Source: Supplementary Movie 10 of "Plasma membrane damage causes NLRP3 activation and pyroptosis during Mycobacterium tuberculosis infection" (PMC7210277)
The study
The authors infect human macrophages with Mycobacterium tuberculosis (Mtb) and use time-lapse and correlative microscopy of single cells to study host membrane damage, inflammasome activation and cell death.

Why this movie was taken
It follows a damage marker and an autophagy marker together in living infected cells. The cells are THP-1 macrophages (a human monocytic line, differentiated with PMA) expressing mNeonGreen-LC3B (green, an autophagy protein) and galectin-3-mScarlet (magenta, binds glycosylated proteins normally confined to the inside of the phagosome, so it is used as a marker of ruptured phagosomes). The bacteria are Mtb expressing BFP (blue). No drug treatment is mentioned. Single-panel confocal time-lapse, merged colours. The printed clock runs from 0.00 to 81.95 min, about half a minute per frame; how time zero relates to the addition of bacteria is not stated. No scale is given for the movie.

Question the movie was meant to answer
How are galectin-3 and LC3B distributed around intracellular Mtb over time, and how do the two signals relate to each other, if at all?

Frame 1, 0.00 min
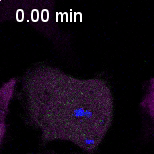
A macrophage takes Mtb into a phagosome whose membrane keeps the bacteria apart from the cytosol. Glycans on that membrane face the lumen, so cytosolic galectin-3 can bind them only if the membrane breaks. In other work, Mtb breaches the phagosome using its ESX-1 secretion system and the lipid PDIM. LC3B is also largely soluble at rest. Once conjugated to lipid, it attaches to autophagosomes forming around damaged compartments, or directly to single damaged membranes. Following both reporters in one cell can therefore show whether damage and the autophagy machinery coincide at a bacterium, and in which order.

At the start, this macrophage shows no sign of an open phagosome. Galectin-3 and LC3B are both spread through its cytoplasm, with no ring or patch of either around the bacteria: a clump of probably two or more bacilli in the cell body, a smaller one near the cell's tapered edge, and a faint thin bacillus near the side margin. The few LC3B specks are no stronger than the noise. The phagosomes are thus probably intact, although small ruptures, or ones outside this optical plane, could be missed. The neighbours on either side have more galectin-3 and less LC3B, probably reflecting uneven reporter expression.

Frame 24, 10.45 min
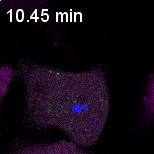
The macrophage still shows no response at its bacteria. Galectin-3 remains diffuse around the main clump, with no patch or ring, so there is no detectable rupture of that phagosome over these ten minutes. LC3B does not gather there either.

LC3B does form a few small puncta elsewhere, the brightest just inside the cell margin and well away from any bacillus. Similar spots have come and gone along this edge, without galectin-3. They are probably basal autophagosomes moving through the optical plane, which would suggest that the reporter can mark autophagic membranes in this cell and that the bacteria are simply not attracting them yet.

The macrophage is alive and motile, reshaping its edges as a neighbour moves in beside its tapered end. The bacilli near that end shifted inward, dimmed and are now out of view, most likely by leaving the focal plane. The thin bacillus near the side margin stays in view and became clearer, also without either marker.

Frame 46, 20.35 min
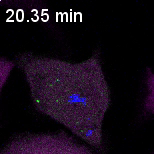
The macrophage still holds its Mtb without detectable phagosome rupture. Galectin-3 stays evenly spread right up to the main clump and the smaller groups, with no ring or patch at any of them.

LC3B puncta are somewhat more numerous and one is clearly brighter, but they remain away from the main clump. The brightest, probably a single structure seen from about 15 min, drifts outward to the cell margin and gains signal by 20 min. It carries neither galectin-3 nor a visible bacillus, so it is most likely a basal autophagosome growing, fusing or moving into focus. A faint LC3B spot lies near the bacilli at the tapered end without surrounding them, and that closeness may be chance.

Those bacilli came back into view by about 12 min, which supports their having left the focal plane, while the thin bacillus beside them has faded. The macrophage pulls in its side margin and becomes more angular, so motility continues.

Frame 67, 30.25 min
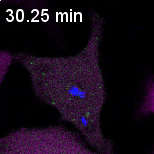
The macrophage polarises while its Mtb phagosomes still show no detectable rupture. It sends a protrusion out from one corner that lengthens steadily and widens, draws in its side margin and stretches its tapered end, probably through actin-driven extension and myosin contraction. Galectin-3 stays diffuse, including up to the bacilli, and its retention in the cytoplasm argues against gross plasma-membrane leakage.

LC3B puncta remain small and short-lived. The LC3B channel shows a different field at 21.45 and from 22.55 to 23.10 min, so its absence from the cell then is a recording lapse and puncta cannot be followed across it. The bright one at the margin is no longer identifiable, and none seen along that edge afterwards persists at that brightness, as expected of mobile basal autophagosomes.

LC3B specks recur beside the smaller bacilli, which now lie deeper in the cell, and a faint irregular patch sits next to them. This makes chance proximity somewhat less likely, but the specks come and go, do not enclose the bacteria and carry no galectin-3, so recruitment is not established. The main clump remains free of both markers.

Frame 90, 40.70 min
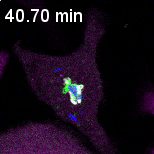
The main Mtb phagosome ruptures abruptly, and the autophagy machinery responds within about two minutes. Galectin-3 is absent at 31.35 min and coats the whole clump at 31.90 min, one time point later, so the breach was probably large enough to expose lumenal glycans throughout that compartment. LC3B is still near background then, outlines the clump faintly by 33.00 min, is twice the surrounding cytoplasm by 33.55 min, and forms bright patches on the galectin-3 rim by 34.65 min. Damage is thus detected first, which fits damage triggering recruitment.

LC3B leaves the cytosol as it loads onto the compartment: its diffuse signal falls to about 55% of the pre-rupture level by 40.70 min, while the neighbour's does not fall and this cell's diffuse galectin-3 changes little. Recruitment is probably draining the soluble pool.

The coat breaks into lobes and ring-like vesicles bulging from the bacteria. Most carry both markers, but by 40.70 min one side is rich in LC3B with little galectin-3. That side could be new autophagic membrane or membrane with few exposed glycans; direct LC3B conjugation to damaged membrane remains possible too. Small galectin-3 puncta nearby may be shed fragments.

The smaller bacilli remain unmarked, so the response is local. The macrophage stays intact and motile.

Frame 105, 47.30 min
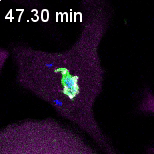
The macrophage keeps building up LC3B on the ruptured Mtb compartment and remodels that membrane into an elongated shape. The LC3B-rich side thickens into a continuous band, and LC3B now overlaps much of the bacterial clump as well as its border. This suggests that LC3-marked membrane is spreading over the bacteria within the optical section, though it does not show that they are sealed inside an autophagosome. Diffuse LC3B has dropped further, to about a third of its pre-rupture level, while the neighbour's remains steady, so the compartment is still drawing on the soluble pool. Galectin-3 persists along the opposite side and lower end, so the exposed glycans have not been cleared.

The rounded lobe at one end, which carried both markers, lengthens and by about 45 min bends into a tapering, mostly LC3B-positive tail. Motor pulling along microtubules could draw it out, or a phagophore could be extending; the movie cannot distinguish these.

The tail points toward a small bacillus but does not enclose it. The smaller bacilli remain unmarked, so the response is still confined to the damaged compartment. The macrophage retains its cytoplasmic galectin-3 and keeps changing shape, blunting one pointed corner.

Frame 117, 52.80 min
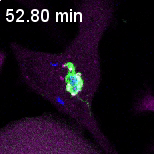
The macrophage now draws very thin, LC3B-positive tubules out of the ruptured Mtb compartment. One points sideways at 47.85 min and is gone about half a minute later. A longer-lived one is absent at 50.05 min; a lone LC3B spot lies beyond the lower end at 50.60 min, a tubule with a brighter tip reaches that region by 51.15 min, and by 52.80 min it is about as long as the compartment itself, bending along the cell margin toward the tapered end. Its advancing tip fits a kinesin or dynein pulling membrane along a microtubule better than a fixed structure entering focus. It carries no galectin-3 signal that can be told from background, so it probably comes from LC3-marked membrane with few exposed glycans, although so thin a tubule could hide a weak signal.

The earlier tail at the opposite end shortens and curls into a thicker hook, so it was not steadily extending toward the small bacillus. LC3B now borders the rounder compartment almost continuously, while galectin-3 persists in patches. Galectin-3-rich, LC3B-poor puncta brighten beside it and at the hook's tip, possibly damaged fragments separating or being sorted. The smaller bacilli remain unmarked.

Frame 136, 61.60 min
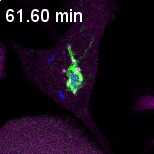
The macrophage keeps pulling the LC3-marked membrane of the ruptured Mtb compartment into dynamic tubules. Between 53.35 and 53.90 min the hook springs out into a thick tail, so its curling was temporary rather than a retraction. The tail is longest around 57.75 min, then shortens; galectin-3 marks its base and parts of its far end, suggesting that some damaged phagosome membrane is drawn out with it.

A second thin tubule leaves the lower end at 53.35 min, and one appears to fork by 55.55 min; they have mostly faded by 61.60 min through retraction, breakage or loss of focus. Another leaves the galectin-3-rich base of the tail by 58.85 min and reaches toward the cell's broad extension. Such changing directions fit motors pulling along several microtubules. One tubule passes close to a small bacillus group without coating it.

Galectin-3 on the compartment and its tail falls by about 30% over this interval, more than LC3B, which may reflect shedding or masking of exposed glycans, or membrane leaving the plane. The galectin-3-rich punctum beside the compartment gains some LC3B and looks ring-like from 58.85 min, probably a damaged vesicle acquiring LC3B after galectin-3. The smaller bacilli remain unmarked, and the macrophage stays intact.

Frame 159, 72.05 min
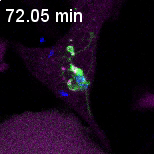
The macrophage is constricting the LC3-marked membrane of the ruptured Mtb compartment into separate lobes. The neck of the thick tail thins sharply between 63.25 and 65.45 min to a faint strand, later a line of specks. By 72.05 min the shortened tail has rounded into a ring-like vesicle carrying galectin-3 at its base, with a small galectin-3-positive spot beyond its tip. Motor tension on a narrowing neck probably explains this; whether the neck is cut is not clear, since the specks may belong to a very thin bridge.

A pointed LC3B-positive spike shoots out sideways by 62.70 min, one time point after none was visible, then recoils by 66.55 min into a lobe that opens into a hollow, double-marked ring. Thin tubules persist, one lengthening along the margin toward the tapered end.

LC3B now caps one end of the bacterial clump and coats the rest patchily, so the nearly continuous border has not matured into a visibly sealed envelope. The smaller bacilli remain unmarked, as does one that appears outside the cell; the macrophage remains intact.

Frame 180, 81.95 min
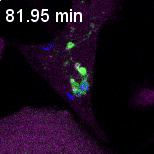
The macrophage keeps dividing the ruptured compartment's membrane into LC3B-rich bodies, without visibly sealing Mtb inside one. The LC3B cap condenses into a dense, galectin-3-poor oval and partly draws away from the bacilli, with a paler, double-marked vesicle at its tip. The hollow side lobe collapses into two double-marked spots by 77 min, then lengthens into an arm beside bacilli that retain only patchy LC3B. Fusion, membrane folding or sorting of damaged fragments could produce this.

A faint strand joins the outlying vesicle to the cap until at least 77.55 min; only specks remain there by the end, so the two may by then have separated. The tubule along the margin fades, while the one toward the broad extension persists.

A bacillus outside the cell touches its edge by about 76 min, with a thin cell edge beside it at 77 min, and by the end lies within the cell outline next to another bacillus. This could be fresh uptake, although one plane cannot exclude a bacillus lying on the surface. Smaller bacilli stay unmarked, even the one now close to the damaged compartment.

Throughout this movie, galectin-3 precedes LC3B and then overlaps it only partly. The macrophage retains cytoplasmic galectin-3 about 50 min after rupture, so this damage has not caused visible lysis.

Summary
Cytosolic galectin-3 can bind lumenal glycans only when a phagosome membrane breaks, so it reports damage. LC3B reports membrane marked by the autophagy machinery. For the first 31 min, this living, motile macrophage kept both reporters diffuse around its Mtb, apart from small, probably basal, LC3B puncta. Between 31.35 and 31.90 min galectin-3 coated the main bacterial clump, indicating abrupt phagosome rupture. LC3B outlined it faintly by 33.00 min and formed bright patches on it by 34.65 min. As LC3B spread over the compartment, diffuse LC3B fell to about a quarter of its earlier level by 52.80 min. From about 45 min the cell drew LC3B-positive membrane into a tail and, from 48 min, thin tubules, probably by motor pulling along microtubules. The tail's neck thinned by 65 min, leaving an outlying vesicle joined for a time by a fine strand. By 81.95 min the LC3B-marked membrane lay in dense bodies and vesicles, leaving bacilli patchily coated, with no visible seal. The macrophage showed no visible lysis.

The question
The movie answers this clearly for one compartment in one cell, and only partly in general. Neither marker gathers at the bacteria at 0.00 or 20.35 min. Galectin-3 arrives within one time point, by 31.90 min, and LC3B is clear on the same compartment by 33.55 min, at most about 2 min later. The order fits damage triggering LC3B recruitment, but does not prove that galectin-3 is required. The signals then overlap only partly: at 47.30 and 61.60 min LC3B forms a broader coat and tubules, with galectin-3 in patches. In this plane, galectin-3 on the compartment halves between about 50 and 75 min while LC3B falls by about a third, and by 81.95 min a dense LC3B body has little galectin-3. Smaller bacilli never clearly recruit either marker. The movie cannot show whether LC3B sits on autophagosomes or damaged membranes. In other work on human macrophages, including THP-1, electron microscopy found neither the usual double nor single membrane but multiple LC3-marked membranes after Mtb phagosome damage (PMC11939036).

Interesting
First, thin LC3B-positive tubules without detectable galectin-3 leave the damaged compartment (51.15 to 61.60 min). They resemble the ESX-1-dependent tubulovesicular LC3B structures reported in other human macrophages, whose tubules were also LC3B-positive but negative for galectin-8; there galectin-8 led LC3B by about 15 min, far longer than galectin-3 does here (PMC7710011). They could sort or recycle membrane during repair, as LRRK2–JIP4 tubules do on damaged lysosomes (PMC12459091). I am confident of tubulation, unsure of purpose. Nocodazole, LRRK2 inhibition or JIP4 loss, with tubule counts and correlative electron microscopy, would test this.

Second, the response stays local: one small bacillus group is unmarked even beside the ruptured compartment (81.95 min). Its phagosome may be intact, or those bacteria may already be cytosolic. The contrast is clear, the cause uncertain. Electron microscopy of both sites, and rupture timing across many cells with wild-type, ESX-1 and PDIM mutants, could separate these.

Third, one ruptured phagosome appears to drain much of the cell's soluble LC3B: the diffuse signal is steady until rupture, then falls to about 55% by 40.70 min and 25% by 52.80 min. A neighbour in the same frames shows no loss, so bleaching is unlikely, and diffuse galectin-3 drops only slightly, so thinning explains little. I am fairly confident of the loss, less of its exact size, because display scaling can exaggerate it. A cell this depleted might respond poorly to a second rupture. Volumetric quantification with conjugation-defective LC3B, and a timed second injury, would test this.

